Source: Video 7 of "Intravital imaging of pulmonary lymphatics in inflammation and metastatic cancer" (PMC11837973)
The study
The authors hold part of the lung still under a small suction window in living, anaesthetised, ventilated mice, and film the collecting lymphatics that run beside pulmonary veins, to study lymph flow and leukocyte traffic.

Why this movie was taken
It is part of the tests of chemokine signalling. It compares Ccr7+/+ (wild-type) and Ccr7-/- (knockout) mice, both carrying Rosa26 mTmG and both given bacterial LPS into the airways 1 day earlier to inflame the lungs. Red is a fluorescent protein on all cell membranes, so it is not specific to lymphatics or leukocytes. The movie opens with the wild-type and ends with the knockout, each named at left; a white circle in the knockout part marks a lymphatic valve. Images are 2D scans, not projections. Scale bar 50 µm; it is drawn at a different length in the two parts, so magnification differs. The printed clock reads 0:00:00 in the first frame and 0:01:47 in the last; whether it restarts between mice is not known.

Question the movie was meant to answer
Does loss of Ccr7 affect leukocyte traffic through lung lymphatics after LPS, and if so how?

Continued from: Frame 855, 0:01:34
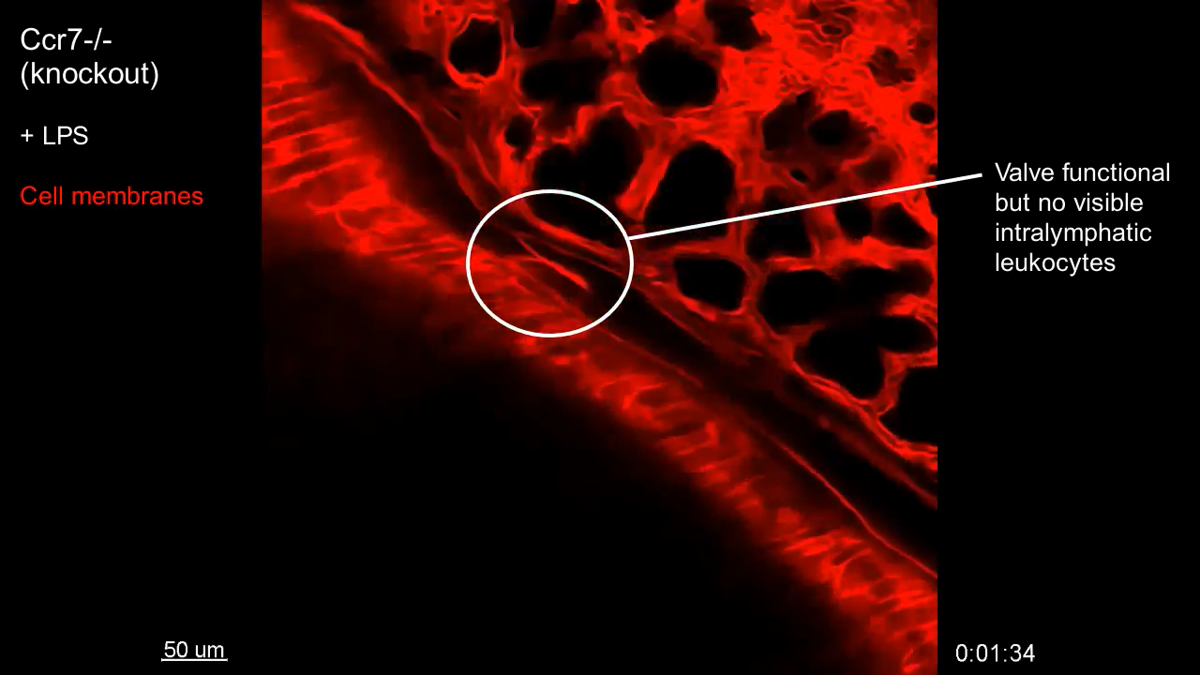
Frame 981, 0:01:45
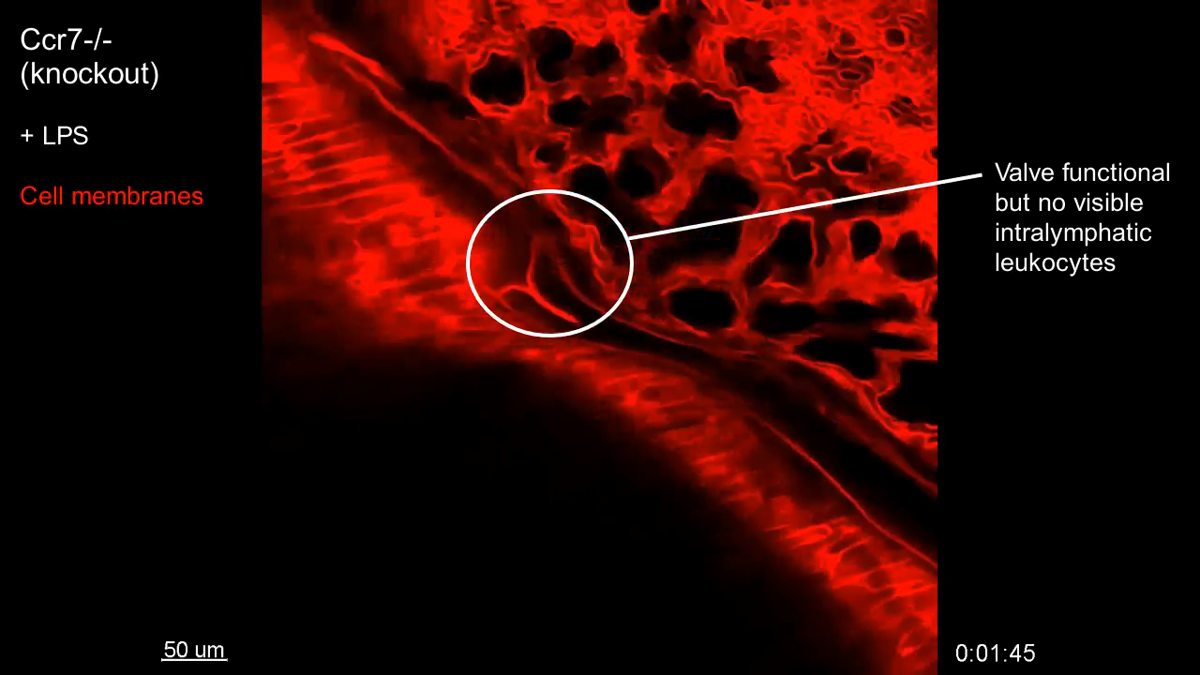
The Ccr7-/- collector still carries no recognisable leukocyte in this plane, now for about 44 s, while its valve leaflets keep moving with the lung. From about 1:36 to 1:43 the leaflets mostly converge downstream, switching on alternate scans between an open V whose tips meet and a narrower, almost fused profile. By 1:45 they bow widely apart at their bases, with a broadened lumen around them and a narrow one just beyond.

That bowed shape could be leaflets ballooned by back-pressure in a closing valve. However, it is the fourth appearance of the same shape, and each time the vein wall bends and the alveoli flatten beside it. Breathing motion caught at that phase can therefore produce much of it. The alternation at quieter moments is also shared by the surrounding walls, so the movie does not separate leaflet movement driven by lymph from movement imposed by the tissue. In an uninflamed mouse of this study, valve function is described as dependent on ventilation, which would fit leaflets working with each breath.

A mobile valve and open lumen make obstruction less likely, so reduced CCR7-dependent entry remains the favoured explanation, although lymph flow was not measured.

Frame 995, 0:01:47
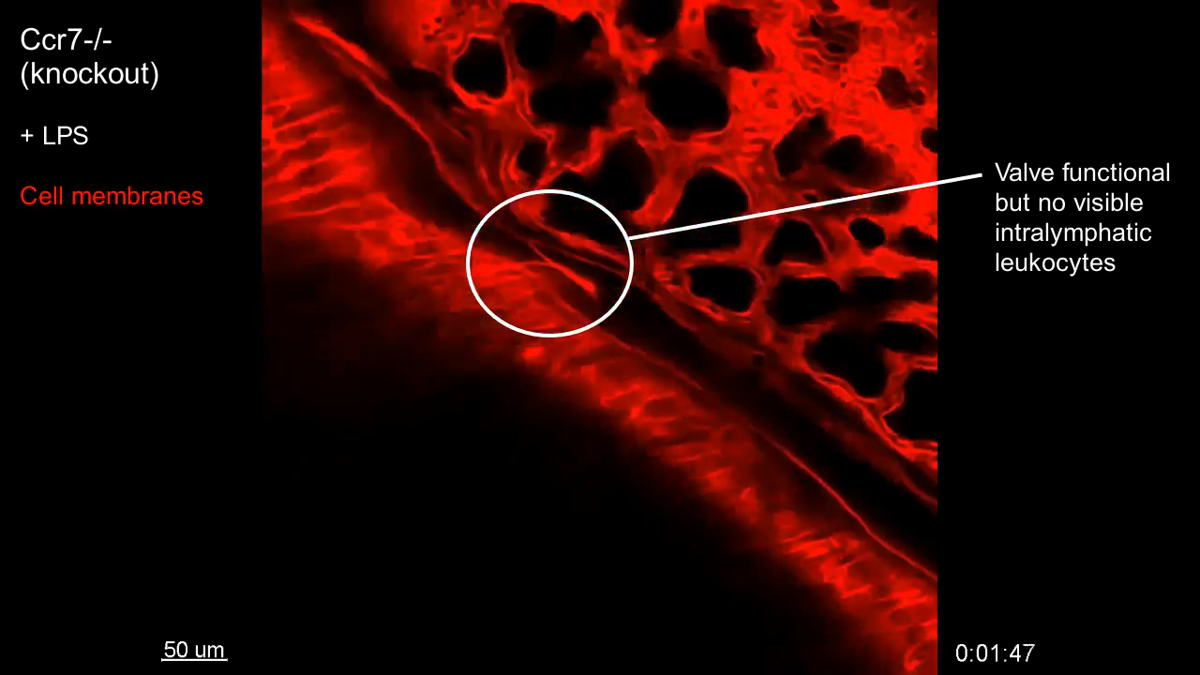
The Ccr7-/- collector ends the movie with its leaflets once more flattened and nearly parallel, and still no recognisable leukocyte in its lumen. The leaflets, bowed apart at 1:45, become slender sheets by 1:47 with a dark gap between their ends, as they did at about 1:09, 1:21 and 1:34. The vein wall straightens slightly before the leaflets do. That order does not show that the leaflets move by themselves, because the breathing distortion passes along the vessel from the lower wall to the valve on every repeat. Leaflets that part at one phase of breathing and converge at another are what a working valve should show, but forward pressure, filling and complete closure were not measured.

The empty lumen now spans about 46 s, against repeated groups of cells in the wild-type and an empty stretch of about 13 s in this study's CCR7-antibody mouse. This favours a real loss of leukocyte traffic after LPS, with CCR7-dependent entry into lymphatics as the probable missing step, above all for dendritic cells. Cell identity, lymph flow and the entry step itself were not seen, and one vessel per genotype cannot show how complete the loss is.

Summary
Collecting lymphatics drain fluid and leukocytes from the lung toward lymph nodes, and their valves keep lymph moving forward. In the LPS-inflamed wild-type lung (0:00 to about 1:21), lymph carries rounded cells, probably leukocytes, repeatedly past a presumed valve leaflet toward one edge of the field. They average roughly 10 µm/s, far faster than crawling, and slow and speed up between about 5 and 15 µm/s. Other cells are held back. Some linger for many seconds in the upstream corner of the leaflet, one with a tail to the endothelium from 0:33. Another glides about 25 µm along the leaflet's downstream face from 0:49, stops by 0:58 and stays to the end. Delivery is uneven, with few cells left in plane by 1:21.

In the Ccr7-/- lung (clock 1:01 to 1:47, not continuous with the wild-type), the collector stays open but carries no recognisable leukocyte. Its thin leaflets bow apart, lie parallel and converge again in four similar passes about 13 s apart (near 1:08, 1:20, 1:33 and 1:46), each with the same tissue distortion. This is probably breath-by-breath movement sampled stroboscopically. It shows a pliable valve that moves with breathing, but not how well it opens or seals.

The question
The movie answers partly. The difference is clear: wild-type lymph carries cells almost throughout, whereas the knockout lumen shows none for 46 s. Loss of Ccr7 therefore appears to reduce intralymphatic leukocytes sharply after LPS, and the open lumen and mobile valve make a blocked vessel less likely. Two other experiments in this study help. A pertussis toxin-treated mouse, in which Gi-coupled chemokine signalling is blocked, also shows a mobile valve and a lumen without obvious cells. A mouse given CCR7-blocking antibody still carries leukocytes, but in clusters with an empty stretch of about 13 s, so lulls occur and blocking need not abolish traffic. How the knockout acts is inferred: CCR7-deficient dendritic cells show about 90 percent less migration from inflamed tissue (PMC6546724), so entry into lymphatics is the probable missing step. Entry, cell identity and knockout lymph flow were not seen, and this is one narrower vessel per genotype in a single plane.

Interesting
First, no leukocytes of any kind appear in the knockout, although other LPS-inflamed lungs in this study carry dendritic cells, monocytes or macrophages, and neutrophils in lymph. In skin, neutrophils leave by lymphatics without CCR7 (PMC4479041), while in lung, monocytes follow CCR7-bearing dendritic cells to the node through CCL5 (PMC10072223). Losing dendritic cells might therefore empty the vessel of followers too. Confidence is low; count labelled dendritic cells, monocytes and neutrophils across many vessels, with injected tracer beads to check flow, and test whether wild-type dendritic cells restore monocyte traffic.

Second, wild-type cells change speed together, and the slow phases tend to recur with the breathing distortion, about every 12 s. I am fairly confident that lymph sets the pace, and moderately that breathing adds a to-and-fro movement sampled stroboscopically. Breathing is not the only driver: in another LPS-inflamed mouse of this study, cells still moved with the ventilator off. Faster imaging synchronised to the ventilator would separate the two.

Third, one wild-type cell glides slowly along the valve and then holds for about 23 s while others pass, which resembles rolling followed by adhesion. Valves may be places where leukocytes are captured. Confidence in the glide and arrest is high, in adhesion as the cause moderate; track beads alongside cells and block integrins or ICAM-1.

